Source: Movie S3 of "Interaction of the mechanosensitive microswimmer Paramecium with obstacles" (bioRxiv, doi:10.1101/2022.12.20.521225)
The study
The authors film Paramecium tetraurelia, a single-celled ciliate, swimming freely in shallow PDMS elastomer pools (340 µm deep) containing cylindrical pillars as tall as the pool. They track the cells and measure how they behave around the obstacles.

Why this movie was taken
It is one of a set of examples of single cells swimming in these pools. Here the pillars are placed at random (surface fraction 0.083). The strain is not stated for this movie; it is presumably wild-type stock 51. There is no fluorescent marker: this is dark-field imaging from above under red light (625 nm), so cells and pillar edges look bright on a dark background. The magenta overlay is not explained in the caption; it appears to be the ellipse fitted to the cell and the tracked path. Single panel, 50 frames per second (20 ms apart), printed clock in seconds, playback slowed 2 times. No scale bar; pillars are about 285 µm in diameter and the camera pixel is 3.81 µm.

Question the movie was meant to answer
How does the cell move when it is near a pillar, and what is the timing of any change in its motion?

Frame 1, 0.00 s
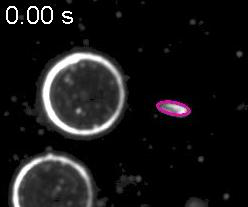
The system is one Paramecium, a ciliate that swims by beating the thousands of cilia covering its surface. Their power strokes, directed obliquely toward the rear, drive the cell forward along a helix as it spins about its long axis.

From other work, touch at the front opens mechanosensitive channels that depolarise the membrane. Voltage-gated calcium channels in the cilia then open, and the calcium that enters reverses the beat, so the cell backs up, turns and swims off: the avoiding reaction. Touch at the rear instead hyperpolarises the cell through potassium channels and speeds up forward swimming [PMC8208649]. A cell can also meet a wall without reversing, sliding along it or being turned by contact and by flow from its cilia. The pillar therefore tests whether contact triggers the electrical response or mostly steers the cell passively, and how soon any change follows.

At 0.00 s the cell is in open fluid, about one body length (roughly 0.13 mm) from the nearest pillar, so its body is not touching it. Its slender body points almost straight at the middle of that pillar. One frame cannot show its speed, its heading or which end is anterior; the brighter end, away from the pillar, may be the rear, but that is a guess.

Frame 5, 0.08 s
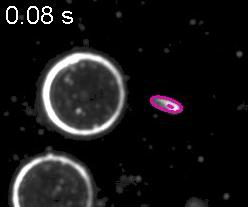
The cell is cruising toward the pillar with no sign of an avoiding reaction. Its centre advances about 30 µm in 0.08 s, roughly 380 µm/s, bringing the leading tip from about 130 to 100 µm from the pillar edge. The first 20 ms step looks shorter than the later ones, but the difference is about one camera pixel, so acceleration is uncertain. The dimmer end leads, supporting the guess that the brighter end is posterior. Backward swimming cannot be excluded over so short a stretch, though forward swimming by rear-directed ciliary strokes is the simpler reading.

The body axis swings by about 8° while the cell advances, so it drifts slightly sideways to its own axis. That probably reflects part of a helical turn; a small active steering change could look the same. The axis still points at the pillar, now somewhat off its middle, so the swing has not turned the cell away, and without contact there is no touch stimulus to start the calcium response.

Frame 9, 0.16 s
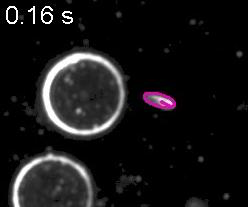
The cell keeps cruising toward the pillar, its cilia still driving it at about the same pace: the centre covers roughly 30 µm in 0.08 s, near 370 µm/s. Individual steps vary, but by about one camera pixel, so this is no evidence of slowing. The dimmer end still leads, and its tip is now about 75–80 µm from the pillar.

The earlier swing has not grown into a sustained turn, as the axis holds within a few degrees. The cell instead travels about 10° oblique to its own axis, as expected for part of a helical path, where the body is tilted to its instantaneous motion. A slow active drift could look similar. If held, this course would still bring the cell to the pillar, but at a slant.

So there is still no reversal or detectable response at a distance. Any disturbance of the ciliary flow by the pillar is too weak here to alter the path measurably.

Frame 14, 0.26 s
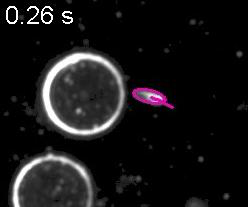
The cell is still on its forward run and has almost reached the pillar without reversing or braking. Its centre advances about 40 µm in 0.10 s, near 400 µm/s. This is within error of the earlier pace, and the tip closes in steadily throughout. The ciliary beat is therefore still driving it forward, with no sign of the calcium-triggered reversal.

The leading tip is now roughly 30–35 µm from the pillar. Cilia are typically about 10 µm long, so they probably do not yet touch the wall, and the front mechanoreceptors have not been pressed. At that range, fluid squeezed between cell and pillar could begin to resist the approach, but no slowing is measurable.

The body axis rocks by only a few degrees while the cell drifts slightly oblique to it. The track stays nearly straight, so no steering away is evident. At this speed the cilia could touch within about 0.06 s and the body shortly after, if the course holds.

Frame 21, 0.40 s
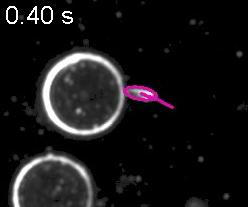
The cell has run into the pillar and its forward progress has almost stopped, but it is not yet backing away. It cruises at roughly 350–400 µm/s until 0.34 s, when its tip is within about 10 µm of the wall and the front cilia could already touch. The tip meets the pillar edge by about 0.36 s. Over the next 0.04 s the cell advances only a few micrometres, about one camera pixel. Slowing may begin just before arrival, but that is uncertain.

This may be simple mechanical blockage, with the cilia still beating rearward, or the calcium response may already be weakening or reversing the beat; the cilia are not resolved. In other work the anterior touch current builds over about 20 ms [PMC8208649] and the ciliary calcium current activates within milliseconds [PMC9946239], so this pause is long enough to contain the signalling before a reversal. The cell does not slide along the wall or pivot on it, as one still pushing forward at a slant often would: its axis shifts by only about 3°, no more than it wobbled while approaching.

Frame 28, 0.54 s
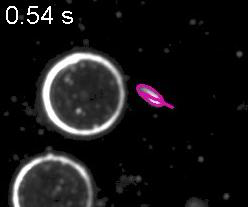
The cell is now making an avoiding reaction: its cilia have reversed, driving it backward away from the pillar. It stays almost motionless against the wall through 0.46 s and is visibly withdrawing from 0.48 s, roughly 0.1 s after contact. It then backs up at about 500 µm/s, briefly near 600 µm/s and so faster than its approach, and by 0.54 s its tip is about 50–55 µm from the wall. The dimmer end still faces the pillar, which strengthens its identification as anterior. At this scale a cell cannot coast on inertia, so a bounce is unlikely; sustained retreat needs reversed ciliary thrust, probably from calcium entry after the front was pressed.

The body also rotates by about 25° in all, nearly all of it after 0.48 s, as the front comes off the wall. The roughly 5° shift while still touching is no larger than the wobble of the approach, so contact has not clearly started the turn. Rotation during free backing suggests uneven beating around the body. The front no longer aims at the pillar's middle but would now just graze its side, so backing and reorientation overlap. Forward swimming has not resumed.

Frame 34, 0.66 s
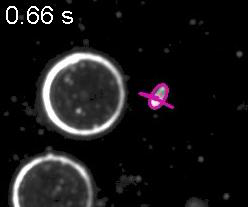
The cell has moved into the turning phase of its avoiding reaction, swinging its front away from the pillar instead of simply backing up. The body axis rotates roughly 85°, slowly at first and then by up to about 25° per 20 ms. The dimmer, anterior end sweeps through about 100 µm while the posterior shifts about half as far, on balance the opposite way. The front now points obliquely away from the pillar, with the whole body clear of it, so wall contact cannot drive this rotation.

Meanwhile the centre's drift slows to about 230 µm/s and becomes mainly sideways to the body, with no backward component left by about 0.62 s. Backward thrust has therefore faded, probably as ciliary calcium falls and cilia recover at different times around the cell; in a model built on recordings, such staggered recovery stops translation and tilts the spin axis, which turns the cell [PMC9946239]. The body also looks about 25% shorter, suggesting out-of-plane tilt, so the true turn may be larger; it looks wider too, so rolling or blur during the fast swing may contribute. Sustained forward swimming is not yet evident, about 0.3 s after contact.

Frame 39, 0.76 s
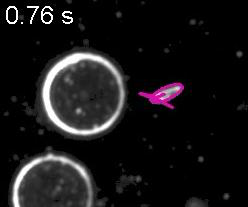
The cell is ending the turn of its avoiding reaction and beginning to swim forward again. Its axis rotates another 35–40°, but the rate falls from about 13° to 5° per 20 ms, leaving its front pointing away from the pillar, roughly 130° from its approach heading. The cell's centre already moves front-first at about 300 µm/s early in the interval and reaches roughly 350–400 µm/s by its end. It now moves within about 10–15° of the body axis, anterior leading, at a pace like the approach.

Probably calcium has been cleared from most cilia, so their rearward strokes are again coordinated and the turning torque fades. The body also lengthens by about a quarter, supporting the earlier inference of tilt. This levelling shifts the body's ends unequally: the anterior moves well out while the posterior mainly swings sideways and hardly advances before about 0.74 s. Part of the centre's early motion may therefore be levelling rather than thrust, and the restored speed needs a longer run to confirm. Recovery thus appears to begin around 0.7 s, some 0.35 s after contact.

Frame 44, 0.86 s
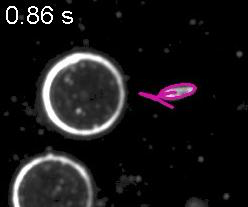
The cell has resumed forward swimming, so its cilia are again mostly beating toward the rear and the avoiding reaction is essentially over. Its centre advances roughly 40 µm in 0.10 s, near 400 µm/s and comparable to the approach. The anterior leads and the posterior now follows, while body length changes little. This confirms the recovered speed, which levelling of the body had left uncertain.

The axis still rotates about 15° in the same sense, but only about 3° per 20 ms, leaving the cell pointing roughly 140–145° from its approach heading. This residual turn could reflect the last uneven ciliary recovery or renewed helical swimming; the run is too short to distinguish them. Most ciliary calcium has probably been removed, though calcium is not measured here.

The posterior moves to over 100 µm from the pillar. About half a second after contact, the cell has therefore converted a frontal collision into a run away from the obstacle.

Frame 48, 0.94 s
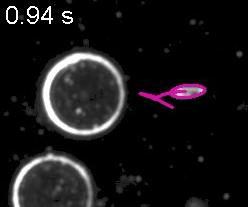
The cell is now established in its new forward run, with cilia again beating coherently toward the rear. Its centre advances roughly 38 µm in 0.08 s, about 470 µm/s, anterior leading, and its posterior is now about 160 µm from the pillar. This looks somewhat faster than the 330–380 µm/s approach, but individual steps vary by about a camera pixel, so a real speed-up is only tentative. If real, the membrane may be slightly hyperpolarised after the calcium response, raising beat frequency; a more level swimming path could also contribute.

The axis turns another 8–10° in the same sense, slowing to 1–2° per 20 ms, and now points roughly 150° from the approach heading. The cell moves within about 10° of its axis, so thrust is nearly axial again. This fading rotation fits the end of uneven ciliary recovery, though a gentle helical swing remains possible. There is no second reversal, as expected without fresh contact.

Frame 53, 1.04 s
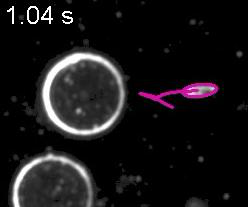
The cell has settled into a straight forward run, and the reorientation has stopped. Its axis now holds within a few degrees, still about 150° from the approach heading, and its centre travels nearly along that axis. Thrust therefore looks balanced around the body, as expected once the cilia have all returned to rearward beating. The lost rotation favours a recovery transient as the source of the late turning. A helical swing near its extreme could also look still for 0.1 s, so that reading remains open.

The centre advances about 46 µm in 0.10 s, roughly 460 µm/s, in steps that vary by about one camera pixel. The previous pace is thus held, some 20% above the approach, so a modest speed-up now looks real. The body also appears up to about 10% longer than during the approach, so swimming closer to the viewing plane may explain part of it; whether the membrane is slightly hyperpolarised cannot be told.

The posterior is now about 215 µm from the pillar. Turning thus fades to undetectable about 0.6 s after contact, some 0.25 s later than forward swimming began to recover.

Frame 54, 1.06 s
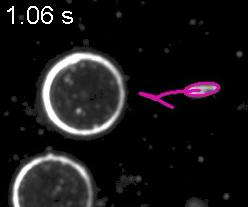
The cell simply continues its forward run. Its centre advances about 8 µm in 20 ms, near 400 µm/s and along the body axis, so its cilia still provide steady rearward thrust, with no second reversal. The apparent tilt of the axis is only a few degrees, opposite in sense to the recovery turn. That could be the start of a helical swing, but it is too small and brief to count as an event.

With the posterior now over 210 µm from the pillar, the whole sequence is consistent with a contact-triggered avoiding reaction. Approach shows no measurable steering. Clear backing follows contact by about 0.1 s, forward swimming starts to recover at about 0.35 s, and the turn fades by about 0.6 s. Calcium entry and clearance probably set this timing, but the movie shows motion only; membrane potential and calcium remain inferred.

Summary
A Paramecium swims by beating its cilia toward the rear. In known physiology, pressing the front depolarises the membrane, calcium enters the cilia and the beat reverses until that calcium is cleared. This cell's movements follow that sequence, although voltage, calcium and cilia are not seen.

From 0.00 to about 0.34 s it cruises toward the pillar at roughly 380 µm/s without braking or turning away. Its anterior reaches the wall by about 0.36 s and the cell stalls there until 0.46 s. From 0.48 s it backs up at about 500 µm/s, which at this scale needs reversed thrust rather than a bounce. From about 0.54 to 0.72 s the backing dies out and the front swings away, clear of the wall, probably because cilia recover unevenly around the body. Forward swimming returns from about 0.7 s. The turn fades by 0.95 s, and the cell leaves at about 450 µm/s, some 150° from its approach heading. The collision is thus converted into escape.

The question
Near this pillar, the cell swims up to contact, stalls, backs away, pivots and swims off: an avoiding reaction rather than passive sliding. Taking contact as about 0.36 s, forward progress stops at once, visible backing follows within about 0.1 s, forward swimming starts to recover at about 0.35 s, and turning ends at about 0.6 s. The authors' caption classes this as an instantaneous obstacle-triggered reaction, which fits the immediate halt. In their companion movie of a delayed one (0.16 s), the cell keeps advancing and turning against the wall and clearly backs off only about 0.2 s after contact. Frames from 0.26 to 0.54 s show approach, contact and retreat; 0.66 s shows the turn; 0.86 and 1.06 s show the new run.

The movie answers clearly for this single encounter. It answers only partly in general: first ciliary touch is unresolved, timing is limited by 20 ms frames, and one event cannot say how often contact triggers reversal.

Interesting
1. The cell stays nearly still at the wall for about 0.1 s before visibly retreating, longer than the roughly 20 ms anterior touch current [PMC8208649] and the millisecond activation of the calcium current [PMC9946239]. The companion movie of a spontaneous reaction, away from contact, shows a similar near-standstill of about 0.1 s before backing. The pause may therefore be the beat's own changeover, beginning at contact, rather than slow sensing or resistance from the wall. The pause is fairly certain; its cause is a guess. High-speed imaging of cilia during controlled touch, with electrical recording, could separate these.

2. Nearly all the turning happens once the front is off the wall, and it continues in one sense through backing and recovery. This favours uneven ciliary reversal or recovery over mechanical deflection by the pillar. The off-wall turn is clear; whether contact biases its direction cannot be told, because the shift at the wall is no larger than the normal wobble. Turn direction could be compared across many contact angles, and with touch-free reversals evoked by electrical stimulation.

3. The cell looks about 25% shorter during the turn and lengthens again as it recovers, suggesting that reorientation is three-dimensional. The spontaneous reaction in the companion movie shows a similar shortening, so the pillar is not needed for it. I am moderately confident, because the outline also widens, so rolling, blur or the fit could contribute. Simultaneous side-view imaging, or pools of different depth, would test this and show whether confinement limits the turn.

